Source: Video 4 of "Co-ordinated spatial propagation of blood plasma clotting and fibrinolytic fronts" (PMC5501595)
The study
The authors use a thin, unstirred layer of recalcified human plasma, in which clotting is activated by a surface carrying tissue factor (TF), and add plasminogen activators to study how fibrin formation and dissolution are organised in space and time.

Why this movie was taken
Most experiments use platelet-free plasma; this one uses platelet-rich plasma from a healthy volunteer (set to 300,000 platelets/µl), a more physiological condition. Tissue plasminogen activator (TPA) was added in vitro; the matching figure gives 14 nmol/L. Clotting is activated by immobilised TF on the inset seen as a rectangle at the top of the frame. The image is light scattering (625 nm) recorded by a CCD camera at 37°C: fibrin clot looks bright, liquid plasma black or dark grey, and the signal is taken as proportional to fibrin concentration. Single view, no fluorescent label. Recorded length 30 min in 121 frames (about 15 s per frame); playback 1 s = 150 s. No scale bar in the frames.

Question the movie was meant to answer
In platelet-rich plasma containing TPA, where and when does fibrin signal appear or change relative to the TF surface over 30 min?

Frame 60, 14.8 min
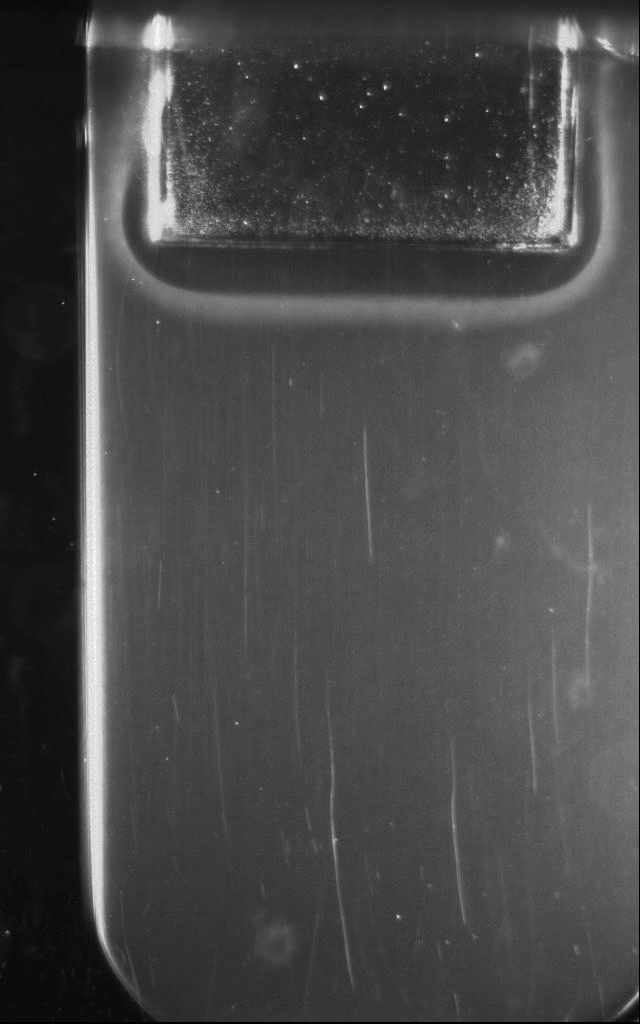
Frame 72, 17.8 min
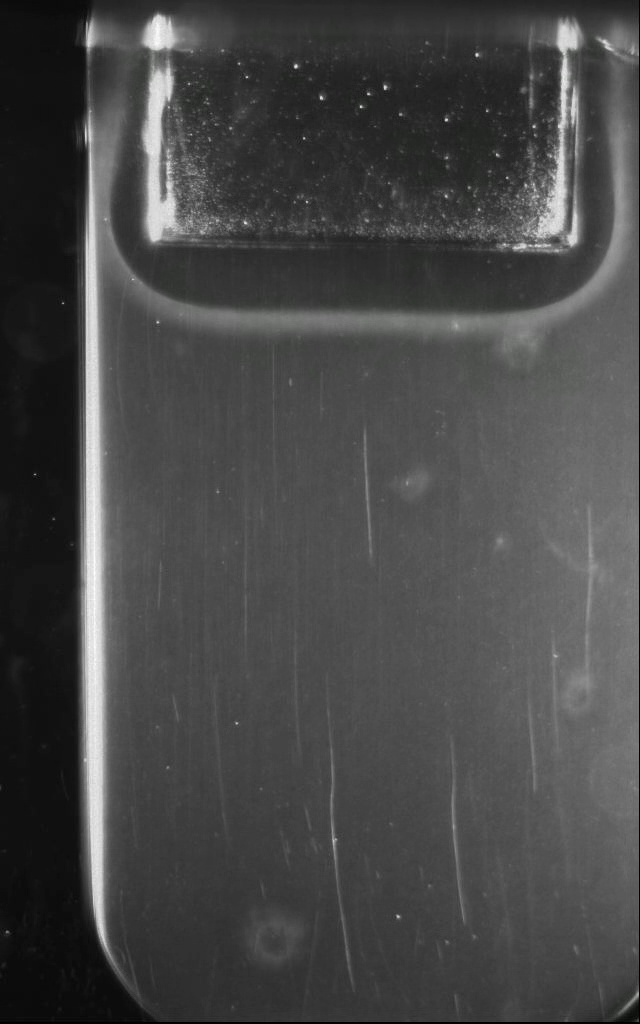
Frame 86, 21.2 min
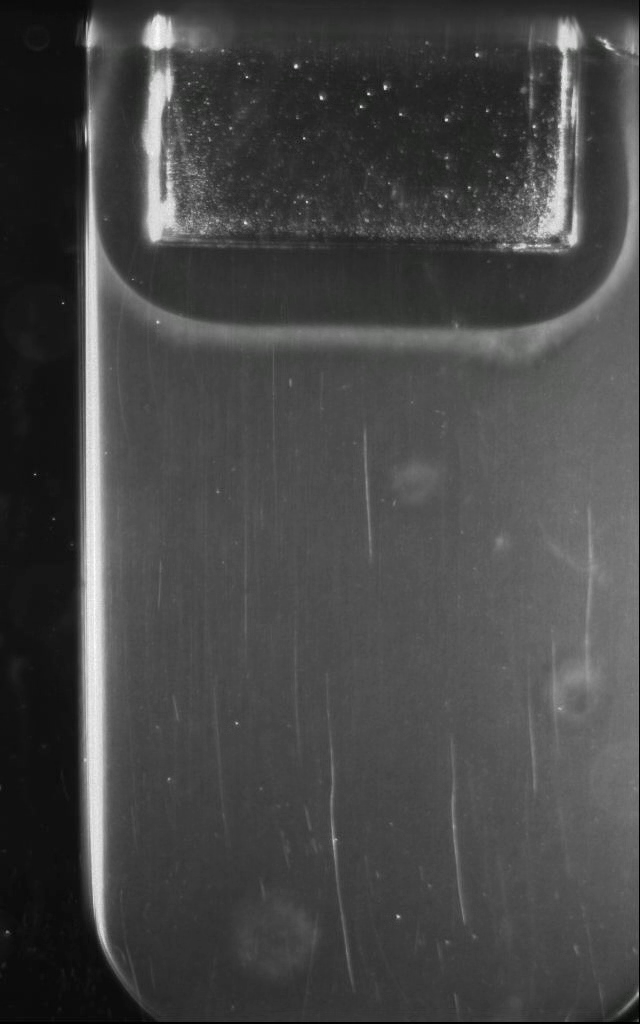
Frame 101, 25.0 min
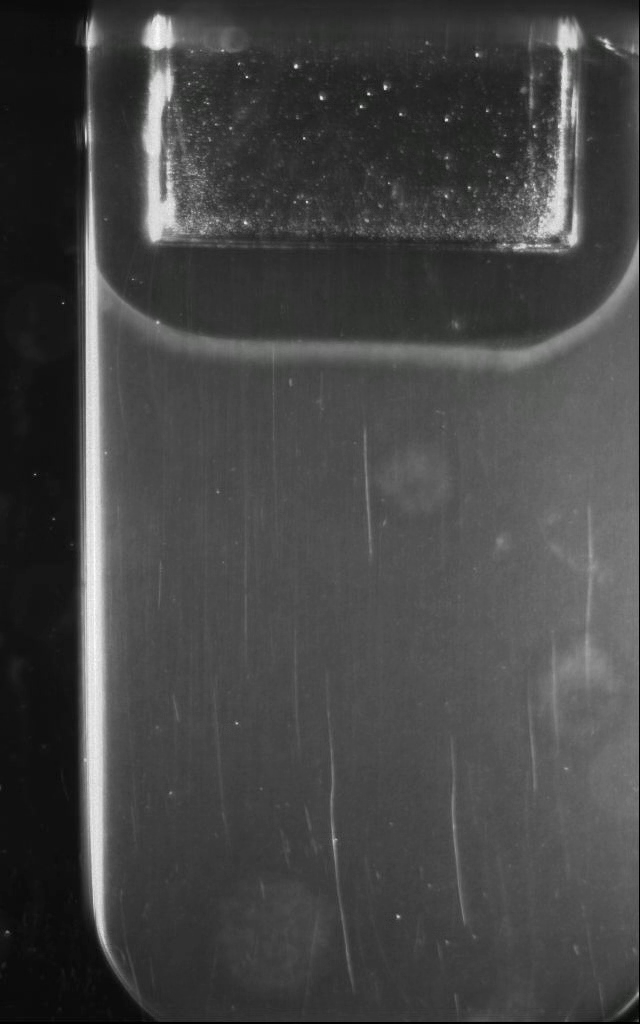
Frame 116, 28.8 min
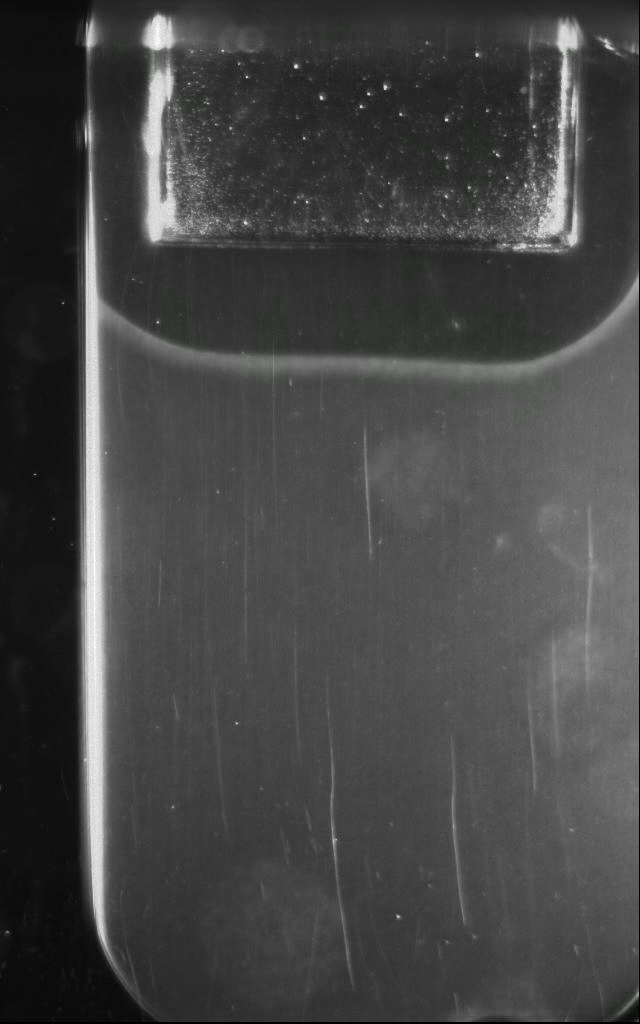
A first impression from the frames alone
A detached clot front keeps a steady pace although its whole source side has dissolved. From about 15 min the band has no visible fibrin link to the TF along the lower face and corners, yet its front advances at nearly constant pace after about 18 min and its width is nearly fixed from about 21-25 min. Spreading from a surface by diffusion alone should slow with distance. A short-lived clot at constant speed resembles a pulse in an excitable medium: thrombin feedback as the activator, plasmin as the delayed remover, used-up fibrinogen as the refractory state. Propagating lysis is the study's own topic; the possible new part is that clotting looks self-sustained in platelet-rich plasma. Platelet membranes or factor XIa may sustain it (inference). Activators crossing the liquid gap from the TF are not excluded.

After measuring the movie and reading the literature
Detached clot keeps advancing, slowing only slightly
In one film of platelet-rich plasma the band of clot keeps moving away from its trigger, slowing only a little, after the clot behind it has dissolved; platelet-free plasma does much the same, and the authors already describe the system as self-sustaining waves.

No movie removes tissue factor (TF), blocks a clotting factor or images thrombin, so self-sustained clotting is untested here. What can be measured is the motion of the band.

In the one movie of platelet-rich plasma on immobilised TF, a separate dissolving edge appears at 7.25-8.25 min in 9 of 9 measurements. By 15 min the gap is darker than the starting plasma, 48.9 against 70.7 grey levels, with no visible fibrin link. The outer front keeps going. It does slow: speed at 15-20 min is 0.72-0.85 of that at 10-15 min in 9 of 9. Afterwards it is flatter, 25-30 min being 0.83-0.98 of 15-20 min, where a square-root law from clot onset predicts 0.79. A straight line beats an offset square root in 6 of 9 measurements and loses in 3. 'Nearly constant' after 18 min is therefore fair for most of the front, not all. The fixed width is not confirmed: the band narrows from 18.6 px at 21 min to 16.1 px at 29 min.

The other movies argue against a special role for platelets. A detached band forms in 4 of 4 other TPA movies and not in the one without TPA. Main-threshold late/early ratios are 0.98, 0.97 and 1.10 in the three without platelet-rich plasma (S2, S3, S5), 1.12 in platelet-rich S6 and 0.87 in S1, which has no lysis. Single measurements scatter widely, for example 0.68-1.21 in S2. Detachment brings little speed change in main and S3, but S5 slows in one column set and S6 appears to speed up, possibly from halo errors.

The best reading is the established one: TF starts clotting, thrombin feedback carries it outward, plasmin follows. Activators diffusing across the liquid gap remain open. A constant-flux diffusion curve beats constant speed plus a transient in main and in S1, though main's fitted onset is impossible.

The source paper already has this. It reports detachment and the same pattern in platelet-rich plasma, calls the waves self-sustaining and autowave-like, shows this experiment in Fig 3C, and plots a near-straight platelet-free front continuing through lysis to 40 min in Fig 4A. Later work in the same assay reports thrombin propagation independent of TF, and a stationary growth rate at 15-25 min is a standard readout. What remains is a late front track in one platelet-rich movie, which illustrates the stated idea.

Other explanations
1. Activators diffusing from the still-present TF across the liquid gap: about 20% as main driver, and a likely contributor. For: constant-flux fit rms 0.62 v 1.64 for constant speed plus transient in main, and 0.26 v 1.0 in S1 with a sensible onset of 0.18 min. Against: main's fitted onset is -5.4 min, unphysical; the form fits S3 and S5 slightly worse and failed numerically in S2 and S6, which is not evidence against it. Not excluded.
2. Platelets specifically make the front self-sustained: about 3%. For: faster in PRP (3.66 v 1.48 px/min late in S3). Against: 3 of 3 TPA movies without platelet-rich plasma have similar late/early ratios; S3 slows less than main between 10-15 and 15-20 min (0.91-1.03 v 0.72-0.85). One PRP movie per TF source, different donors, no platelet test.
3. Threshold or halo artefact producing the apparent steadiness: about 2%. Centre-column late speed is 3.58-3.72 px/min at three thresholds; ratios in single columns do vary with threshold.
4. Bulk activation ahead of the front: spontaneous spots appear, and one merges with the band on the right. Could raise late speed; not separable, may coexist.

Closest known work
Nearest: PMC5501595 (source, opened). Same: detached travelling clot, active medium, self-sustaining waves, PFP front plots through lysis (Fig 4A). Differs: self-sustaining comes from simulation; velocities are first-5-min values; no late PRP track. Left as new: only that PRP track.
PMC12758956 (opened by passages). Same assay in PFP with thrombin imaging: moving thrombin wave independent of TF, set by intrinsic feedback. Differs: no lysis, no platelets.
PMC7259734 (opened by passages). Same assay; defines a stationary growth rate at 15-25 min. Differs: no lysis; microparticles, not PRP.
PMC4310199 (opened by passages). Assay review citing the excitation-wave and intrinsic-pathway work.
PMC3512051 (Dashkevich 2012): could not be opened; title and citations only.

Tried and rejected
Steepest-gradient tracking locked on to the inset edge; replaced by frame-1-subtracted threshold tracking. Detachment at 0.75 min in main and S6 was a halo hit; requiring a sustained edge gave 7.25-8.25 min in main. The S3/S5/S6 part of a check was truncated and was rerun in compact form. Earlier wording that the front 'keeps its pace' for about 20 min and shows no speed change is withdrawn: it slows between 10-15 and 15-20 min. Global sqrt, constant-flux and constant-speed fits did not pick one law. Two S6 and one S5 late ratios could not be computed at the highest threshold. No micrometre conversion: no scale bar in the frames, so speed comparisons between movies assume equal magnification.

